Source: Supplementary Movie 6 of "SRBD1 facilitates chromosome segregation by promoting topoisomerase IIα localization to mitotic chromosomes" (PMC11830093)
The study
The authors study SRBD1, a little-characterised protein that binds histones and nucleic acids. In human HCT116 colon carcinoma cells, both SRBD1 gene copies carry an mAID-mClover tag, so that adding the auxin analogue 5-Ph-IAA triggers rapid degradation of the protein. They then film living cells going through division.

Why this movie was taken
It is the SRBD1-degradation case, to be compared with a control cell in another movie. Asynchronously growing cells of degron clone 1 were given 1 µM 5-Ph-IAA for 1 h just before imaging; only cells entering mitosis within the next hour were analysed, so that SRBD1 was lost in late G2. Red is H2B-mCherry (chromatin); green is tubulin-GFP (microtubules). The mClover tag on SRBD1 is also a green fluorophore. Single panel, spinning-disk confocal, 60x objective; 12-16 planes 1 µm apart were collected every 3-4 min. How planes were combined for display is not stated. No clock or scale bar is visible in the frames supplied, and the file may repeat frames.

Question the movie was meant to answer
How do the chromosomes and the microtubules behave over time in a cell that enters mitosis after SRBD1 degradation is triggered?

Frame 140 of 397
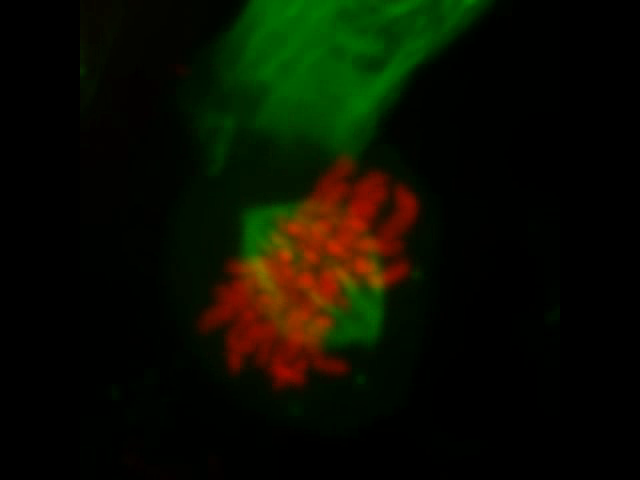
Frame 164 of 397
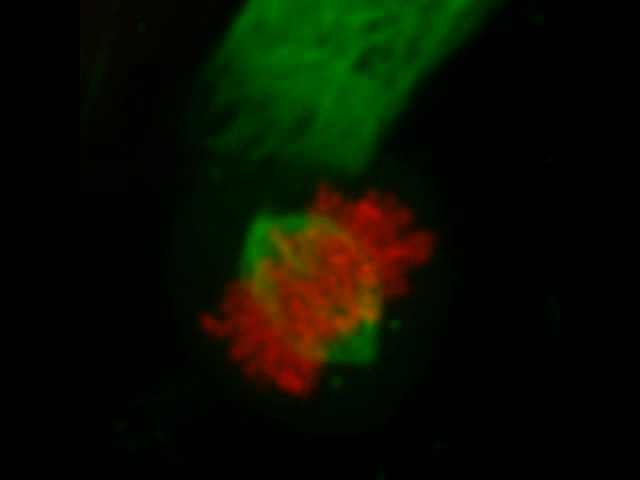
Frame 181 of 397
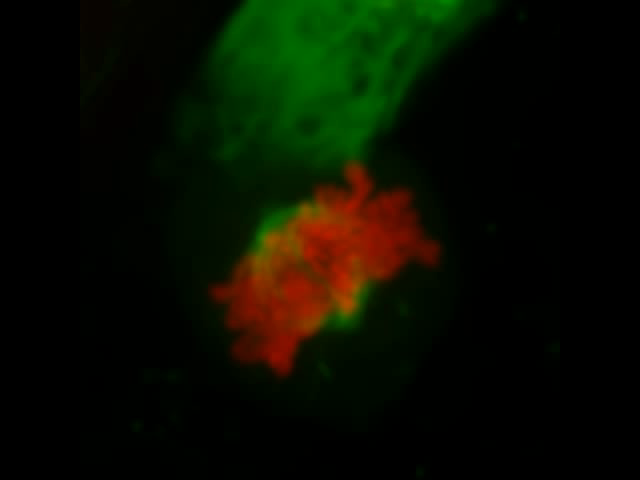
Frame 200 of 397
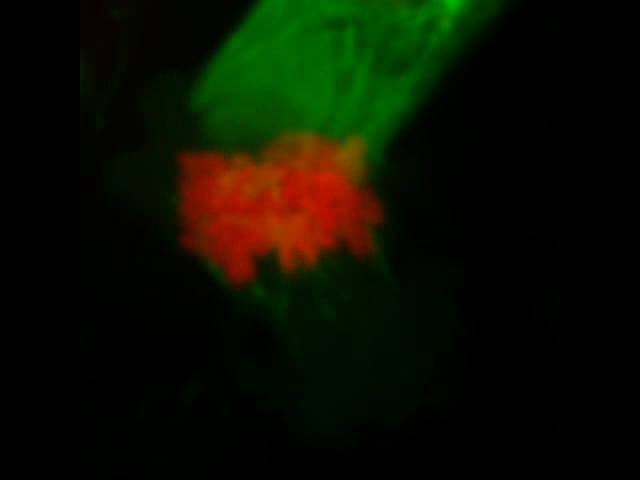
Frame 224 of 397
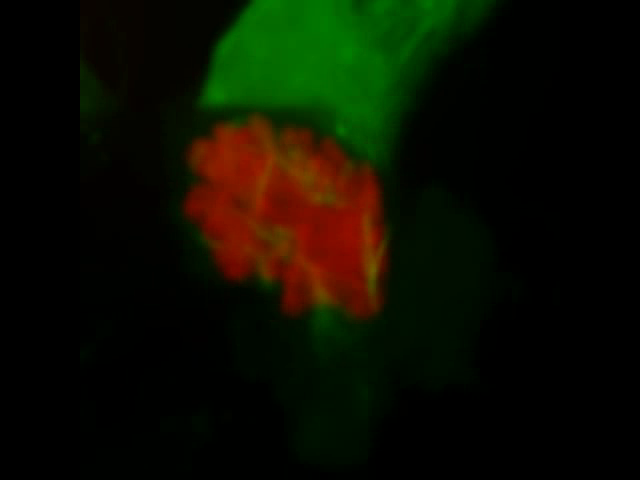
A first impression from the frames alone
Chromatin goes through anaphase-like changes while the spindle shortens and no sister masses separate. Seen: the thick rods give way to a fine mesh at 164, then to smoother chromatin (181-182) and one dense block (193-200). The two tubulin caps approach each other and no two masses form. In the earlier notes, the control showed the same mesh one image before separation, and its spindle lengthened. Established: in normal anaphase the kinetochore fibres shorten and the poles move apart. Inference: the anaphase trigger fired, but sisters still physically joined turned kinetochore-fibre shortening into inward pole movement. That would make the spindle a readout of the mechanical linkage. Premature CDK1 loss with intact cohesin (slippage) or spindle tilt are the alternatives.

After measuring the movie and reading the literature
Spindle poles pulled together in failed anaphase
In one filmed cell lacking the protein SRBD1, the chromosomes change as if starting to separate but stay in one mass while the two spindle ends draw in to it; the authors already report and explain this.

What cannot be tested comes first. The movie carries no marker of cyclin B1, securin, separase, cohesin or centromeres, and there is one SRBD1-degraded cell with tubulin. The anaphase trigger, the nature of the link between sisters and the force on the poles are therefore inferred.

In that one cell the sequence is as the first reader described. Each image is held for six frames, and frame 164 corresponds to 1:24 in Supplementary Fig. 6d, which the authors mark as anaphase initiation. Thick chromosomes at frame 158 become fine threads at 164. The control shows this one image before its sisters part, degraded Movie 3 shows it clearly and Movie 4 less clearly. This is judged by eye; my texture measure did not register the step in the control.

The spindle is still about 175 px long at frame 166, against 173-183 px before. It then shortens to 163, 135, 112 and about 91 px by frame 190, at roughly 3 min per image (hand-picked poles). The control's span grows from 141 to 161 and 179 px. The plate stays thin and long while summed red is nearly constant, so tilt or focus loss does not explain frames 164-190. After frame 200 the mass broadens and I make no claim about length.

One measurement goes against the anaphase reading. At the mesh image the control's plate thickens from 91 to 106 px, but this cell's does not (114 to 108 px). The outward pull that the paper describes is not measurable here. Tubulin over the chromatin also fell by about half, so spindle disassembly contributes.

I still favour anaphase onset with linked sisters, about 65%: the poles approach only after the threads appear, tubulin caps both faces of an undivided plate, and poles separate in the two milder degraded cells of Supplementary Fig. 6e. Slippage and a primary spindle defect remain open.

The finding is not new. The paper states, for this movie, that the poles are pulled together as the chromatin collapses, and its Discussion argues that entanglement probably blocks segregation and consequently spindle movement, while leaving a spindle role open (also peer review). In topoisomerase II-depleted fly cells, cohesin and cyclin B are lost on time though sisters do not disjoin (PMC2525683), an analogy for the trigger. What is left is a pole-distance time course from one cell.

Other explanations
1. Mitotic slippage, cohesin intact (about 15%). For: spindle loss and decondensation follow; no plate thickening at the mesh image. Against: mesh at near-metaphase spindle length resembles control anaphase onset; the authors report intact nocodazole arrest. Not excluded.
2. Primary anaphase-B defect or general spindle disassembly, without pulling through chromatin (about 15%; may coexist). For: tubulin signal falls with the approach. Against: bridge-bearing degraded cells elongate. The authors keep a spindle role open.
3. Tilt or focus loss (under 5% for 164-190). Against: plate stays thin and long, summed red nearly constant. How planes were combined is not stated, so this is indirect. Rotation after 200 is possible.
4. Display or splice artefact (under 2%): regular held frames.

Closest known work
PMC11830093 (source, opened): same cell, same observation, essentially the same explanation. Left over: the pole-distance time course and the mesh-then-shortening order in this one cell.
PMC2525683 (opened at selected passages): topo II depletion in fly S2 cells; cohesin and cyclin B are lost and cells exit on time although sister centromeres do not disjoin. Same: trigger without disjunction. Differs: fly cells, syntelic attachments; the passages read do not describe poles drawn together.
PMC1762334 (not opened, abstract start only): PIAS gamma loss in human cells; sisters stay linked even if cohesin is removed, but with a checkpoint-dependent metaphase block.
PMC4686863 (not opened, abstract only): avian PICH-null cells with a topo II inhibitor show anaphase non-disjunction and aborted cytokinesis.

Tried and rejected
Automatic spindle span: worked in metaphase and control, failed from frame 166 and those values discarded, replaced by hand picks. LoG texture as a mesh detector: failed its positive control (no step in Movie 5 at 172-178), so not used for the mesh. Plate thickening as a test of sister pulling: positive in the control, negative in this cell. Tilt: rejected for 164-190 by plate thickness. Seven searches surfaced no other title or abstract opening describing poles drawn together; most hits were not opened.

